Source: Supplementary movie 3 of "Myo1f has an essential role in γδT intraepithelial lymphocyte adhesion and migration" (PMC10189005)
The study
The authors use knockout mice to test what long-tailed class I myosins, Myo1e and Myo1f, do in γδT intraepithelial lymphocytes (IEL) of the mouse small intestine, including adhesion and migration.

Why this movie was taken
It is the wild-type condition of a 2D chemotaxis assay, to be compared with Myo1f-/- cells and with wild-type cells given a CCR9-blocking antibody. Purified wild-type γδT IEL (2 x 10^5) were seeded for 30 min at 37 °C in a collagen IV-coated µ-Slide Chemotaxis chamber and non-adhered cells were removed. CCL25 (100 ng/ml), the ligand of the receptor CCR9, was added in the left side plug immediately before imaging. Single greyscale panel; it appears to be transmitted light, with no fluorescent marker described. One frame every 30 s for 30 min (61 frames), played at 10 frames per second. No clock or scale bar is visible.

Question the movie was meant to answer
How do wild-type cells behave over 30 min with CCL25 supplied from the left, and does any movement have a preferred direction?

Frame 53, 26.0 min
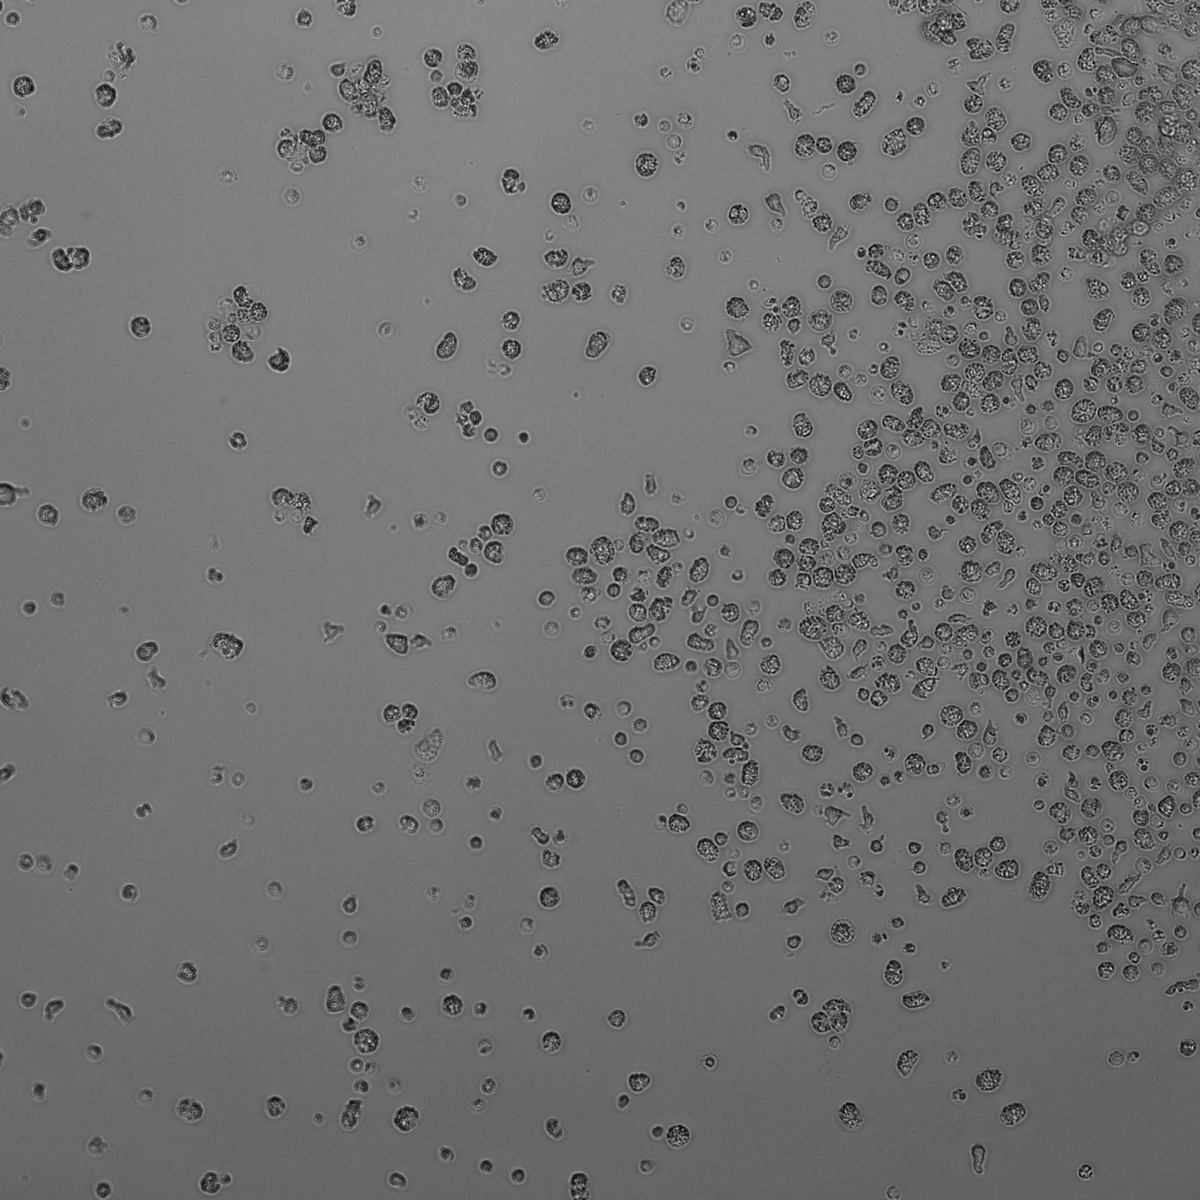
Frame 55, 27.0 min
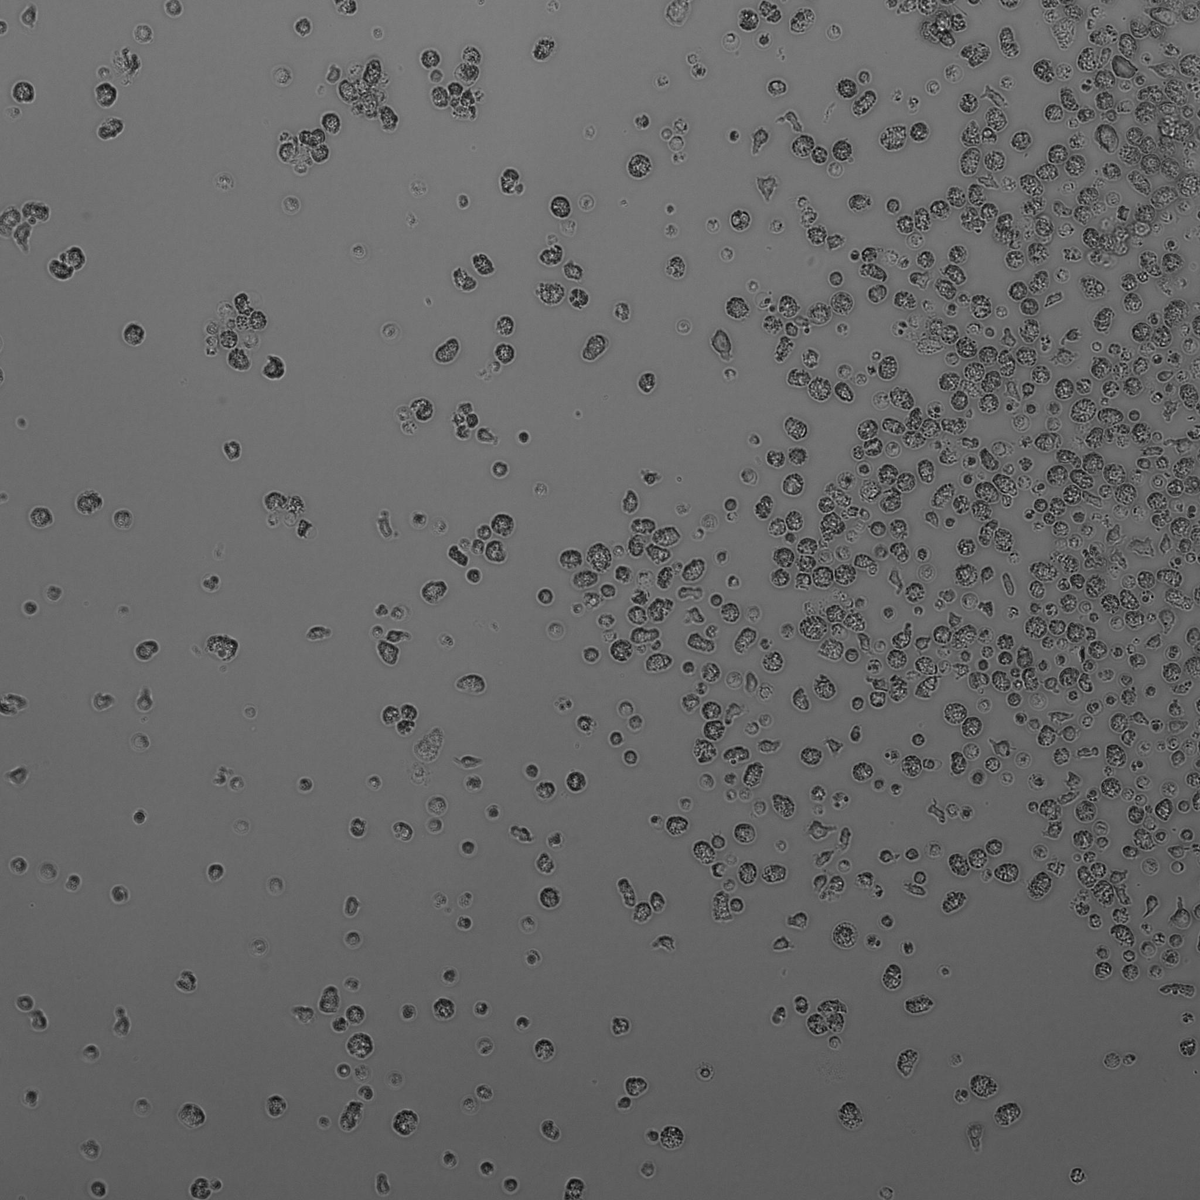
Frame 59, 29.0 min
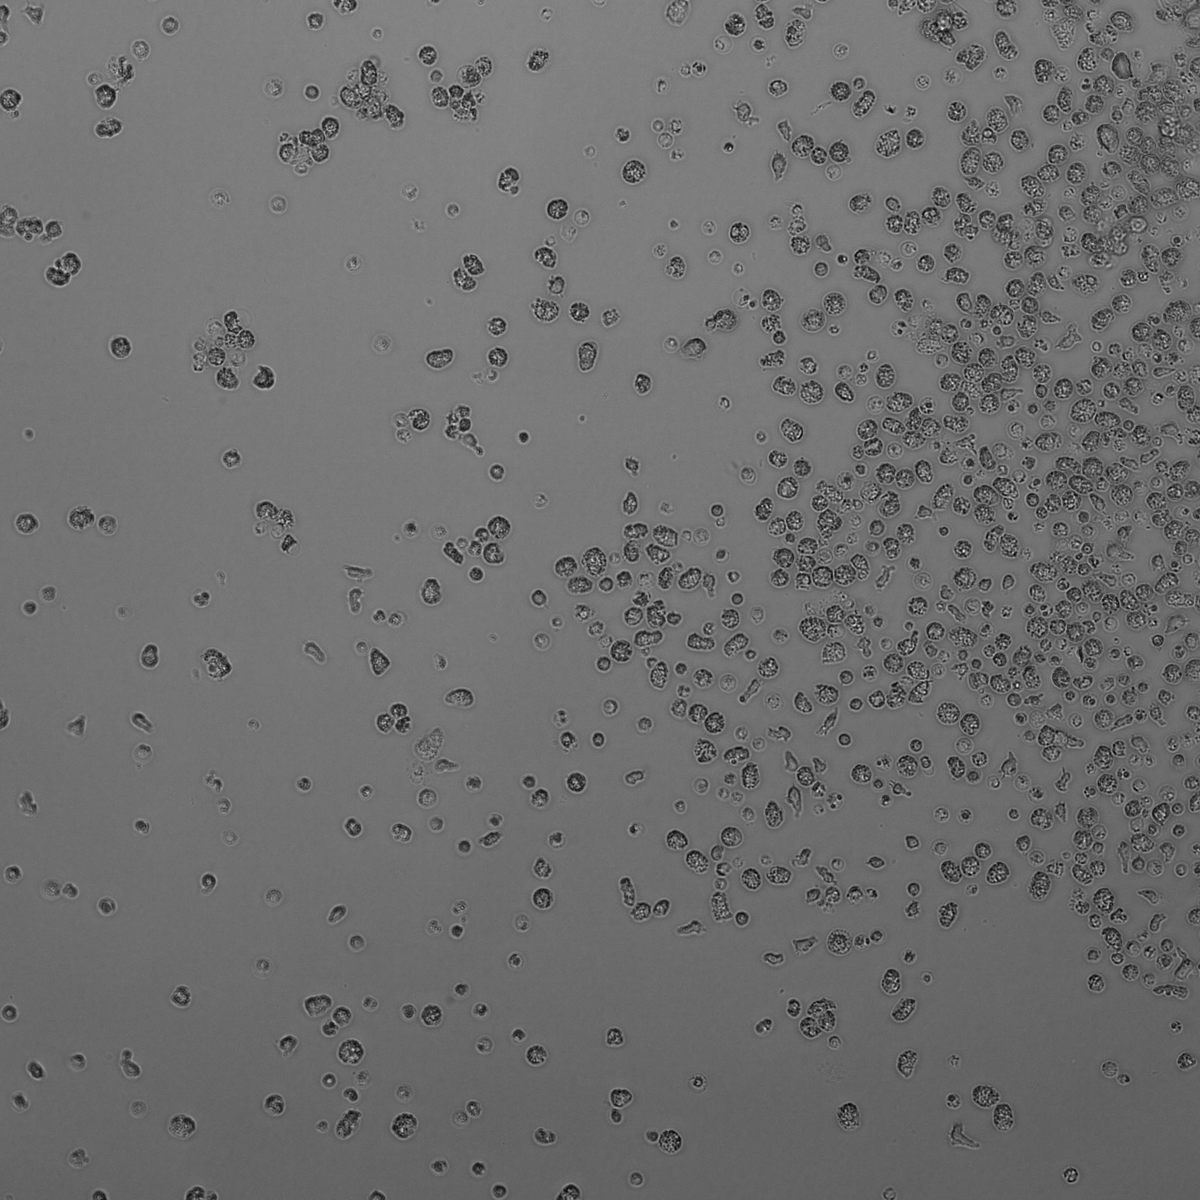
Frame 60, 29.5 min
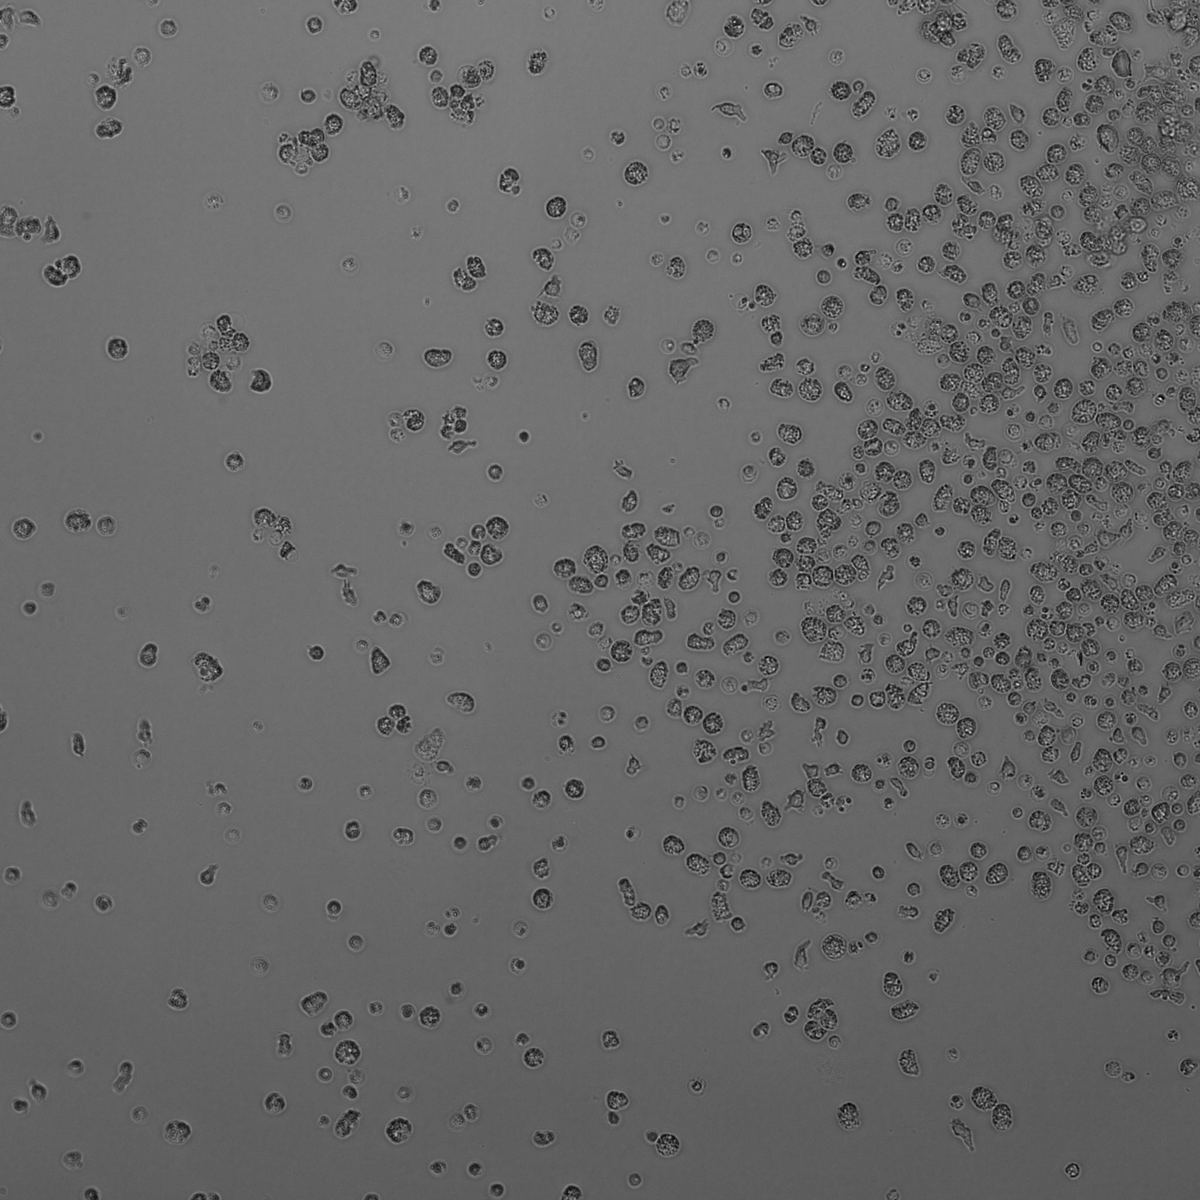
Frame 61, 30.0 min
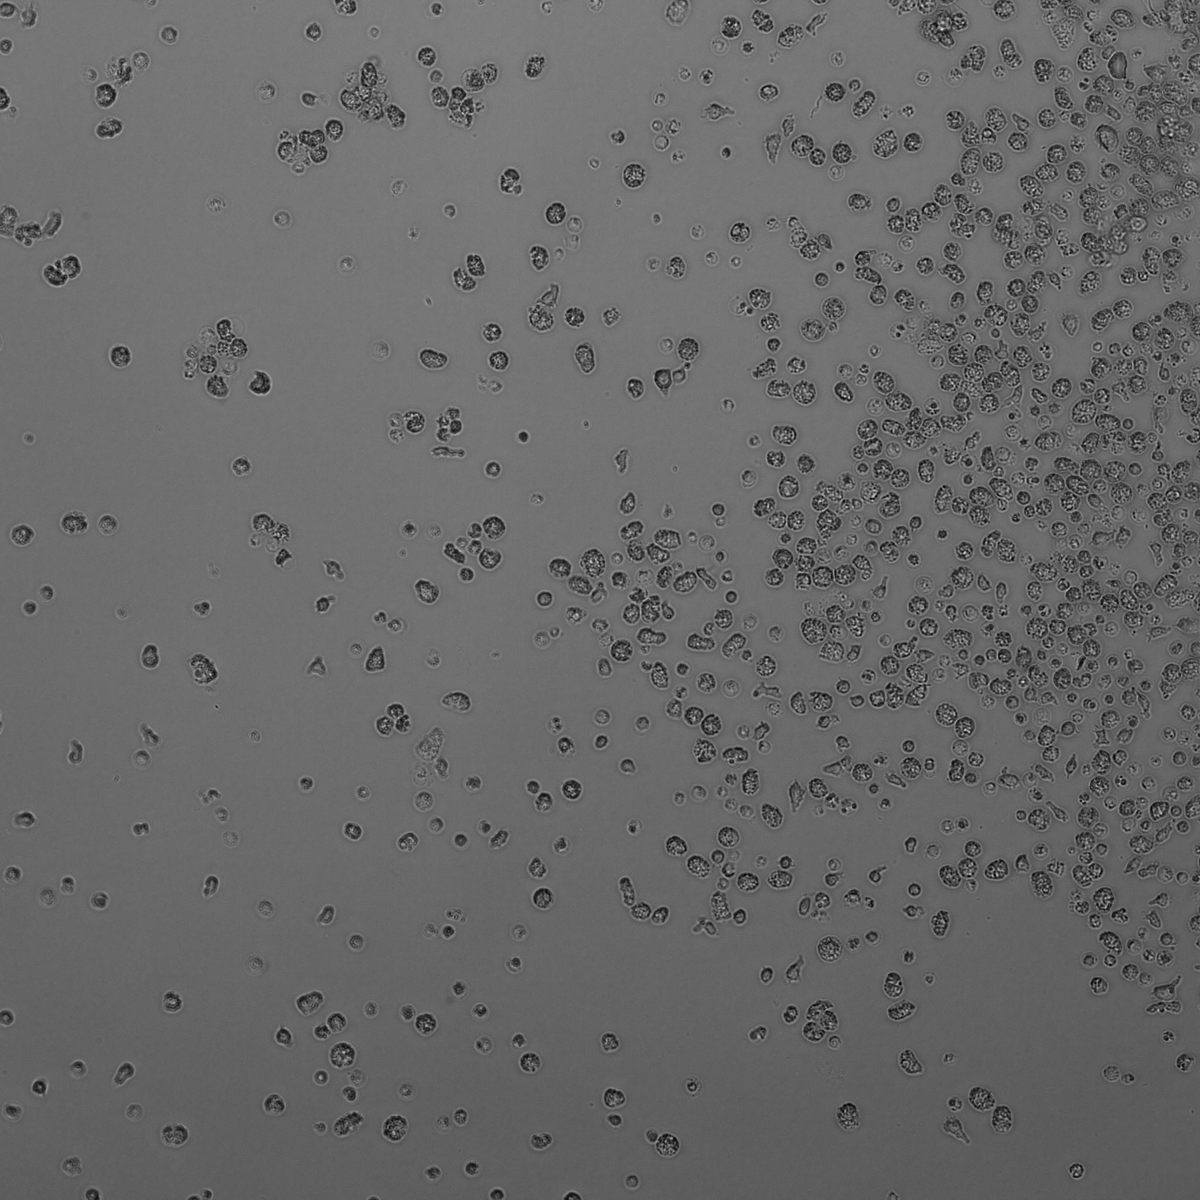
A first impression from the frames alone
A long-stationary granular cell starts moving with a small crawler that passes it, as if towed. Seen: the granular cell has barely moved since about 18 min. It then shifts by roughly a diameter per step at 28.5–30 min while staying round. The small cell comes up beside it, ends ahead of it with a dark knob between them, and by 30 min also appears to touch the crowd-edge cell. The pale round cell nearby stays fixed, so general drift does not explain the sudden start. Inference: an adhesive rear contact or membrane tether lets a motile lymphocyte pull a passive cell off its attachment. An IEL that moves between epithelial cells while exerting such forces could displace its neighbours. This is a single case at low magnification.

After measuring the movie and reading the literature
Small crawling cell seems to drag a larger cell
In one encounter at the end of the movie, a larger cell that had not moved for nine minutes came loose when a small crawling cell touched it and then followed that cell, with the crawler's tail knob between them; T-cell tails capturing other white cells is already described, and pulling was not directly tested here.

Force and adhesion cannot be tested in this recording: one event, four 30-s steps, no marker. What can be tested is timing, drift, order and direction.

The event is real. A large granular cell, which had drifted with the field, became stuck by about 20 min and did not move by a pixel until frame 57. It then moved 25, 9, 22 and 24 px in four steps, while nearby large cells moved a median of 2-3 px. Registration excludes stage motion.

Release coincides with a small crawler. Followed backwards, that cell had carried a dark knob at its rear for about eleven minutes, so the knob is a uropod tip or an attached particle and was not made by the encounter. At frame 57 the crawler reaches the edge of the granular cell, which has not moved. At 58 it overlies the cell's upper edge and the cell is displaced; at 59 it emerges on the far side; at 60 and 61 it leads, with the knob between them and the larger cell following almost parallel (cosines 0.91 and 0.97).

Several measurements speak against a simple tow. In the first step the knob is on the wrong side, so shouldering or rolling fits better; in the second, directions are unrelated (cosine -0.09). Knob and crawler are continuous in the intensity profile, but a bright seam of 1-3 px separates the knob from the granular cell, either a phase halo or a real gap. Towing is thus supported in 2 of 4 steps and inferred, not shown. A second, larger flattened crawler was close by, may have touched the granular cell at 58, and is the one beside the crowd-edge cell at the end; the first reader merged the two.

It is rare. A search for quiet large cells that suddenly leave found this and no other sustained tow in the main movie or Movies 4 and 5, and in a rough proxy count 3 of 367 arrivals beside quiet cells were followed by a 9-px move. Movie 4, from Myo1f-/- mice, has one out-and-back shift of a small round cell toward a retreating crawler, which may be a tug or its own motion.

The source paper's text, Figure 5 and supplement text do not mention this. A review that I opened describes lymphocyte uropods capturing other leukocytes on 2-D substrata. What is left is a larger, previously stuck, possibly non-lymphoid follower in a gut IEL preparation: a modest lead, best tested with faster imaging, a membrane dye and integrin blockade.

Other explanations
1. Drift, flow or stage movement: neighbours' median 2-3 px against 9-25 px, global shift at most about 0.2 px. Under 2%.
2. G detaches by chance and is carried by local flow, or floats behind B without a bond: the seam between K and G allows it; the pale cell and the granular neighbour at (773,323) barely move. About 10%.
3. G crawls by itself, possibly following B: no front is visible, but sampling and lack of marker leave room. About 10%.
4. A pulls G: A's process reaches G's left edge at 58; A then retracts with a gap and G-A distance goes 32, 37, 46, 41 px. A moves a similar way on the last two steps, which counts slightly for it. Main cause about 7%; share in step 1 about 20%.
5. B pushes or rolls G: best reading of step 1; does not fit 60-61, where B is ahead. About 10% for the whole event.
6. Contact generally moves cells: not so. Proxy count of quiet large cells with a new object arriving beside them: main 99 cases, 90 within 4 px, 1 moved 9 px or more; Movie 4 203/173/2; Movie 5 65/65/0, so 3 of 367. Cells recur and contacts were not checked individually. The low rate also means that touching alone is not enough to explain release.

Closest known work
Nearest: PMC2276041 (opened at matching passages; review, 2000). It says that in T cells on endothelium or other 2-D substrata the uropod may capture other leukocytes and mediate homotypic aggregation, proposed as a cell recruitment instrument, citing del Pozo 1996 and 1997 (not opened). It also shows a uropod transiently anchored to a collagen fibre that is pulled as the cell advances. Same: adhesive lymphocyte rear capturing cells on 2-D. Left as new: in one event the follower is larger than the leader, had been stuck for minutes, may not be a lymphocyte, and the preparation is gut γδT IEL. PMC3619129 (opened): uropod adhesion receptors and ERM proteins; nothing on towing in the passage returned. PMC8152227 (abstract opening only): IEL migration in organoids and CD103; no towing in the part seen.

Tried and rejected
Two patch-correlation detectors gave hundreds of false hits and were dropped. A check returned no output. The blob detector recovers the target (positive control); its hits in main and Movie 4 were inspected and it gave none in Movie 5: main 47 and Movie 4 frames 29, 55, 57 are roughly 10 px jumps or drift without towing; main 34 is at the image border. Movie 1: 47 hits, most from a whole-field jump at frame 70; the rest, and 2 hits in Movie 2, were not inspected. Movie 4 frame 48 is the out-and-back event; that small cell later shows fine processes and may have moved by itself. Template tracking of G after release had low correlation (0.31-0.46), so centroids were hand-read. A first test of towing over all four steps fails; only the last two support it.

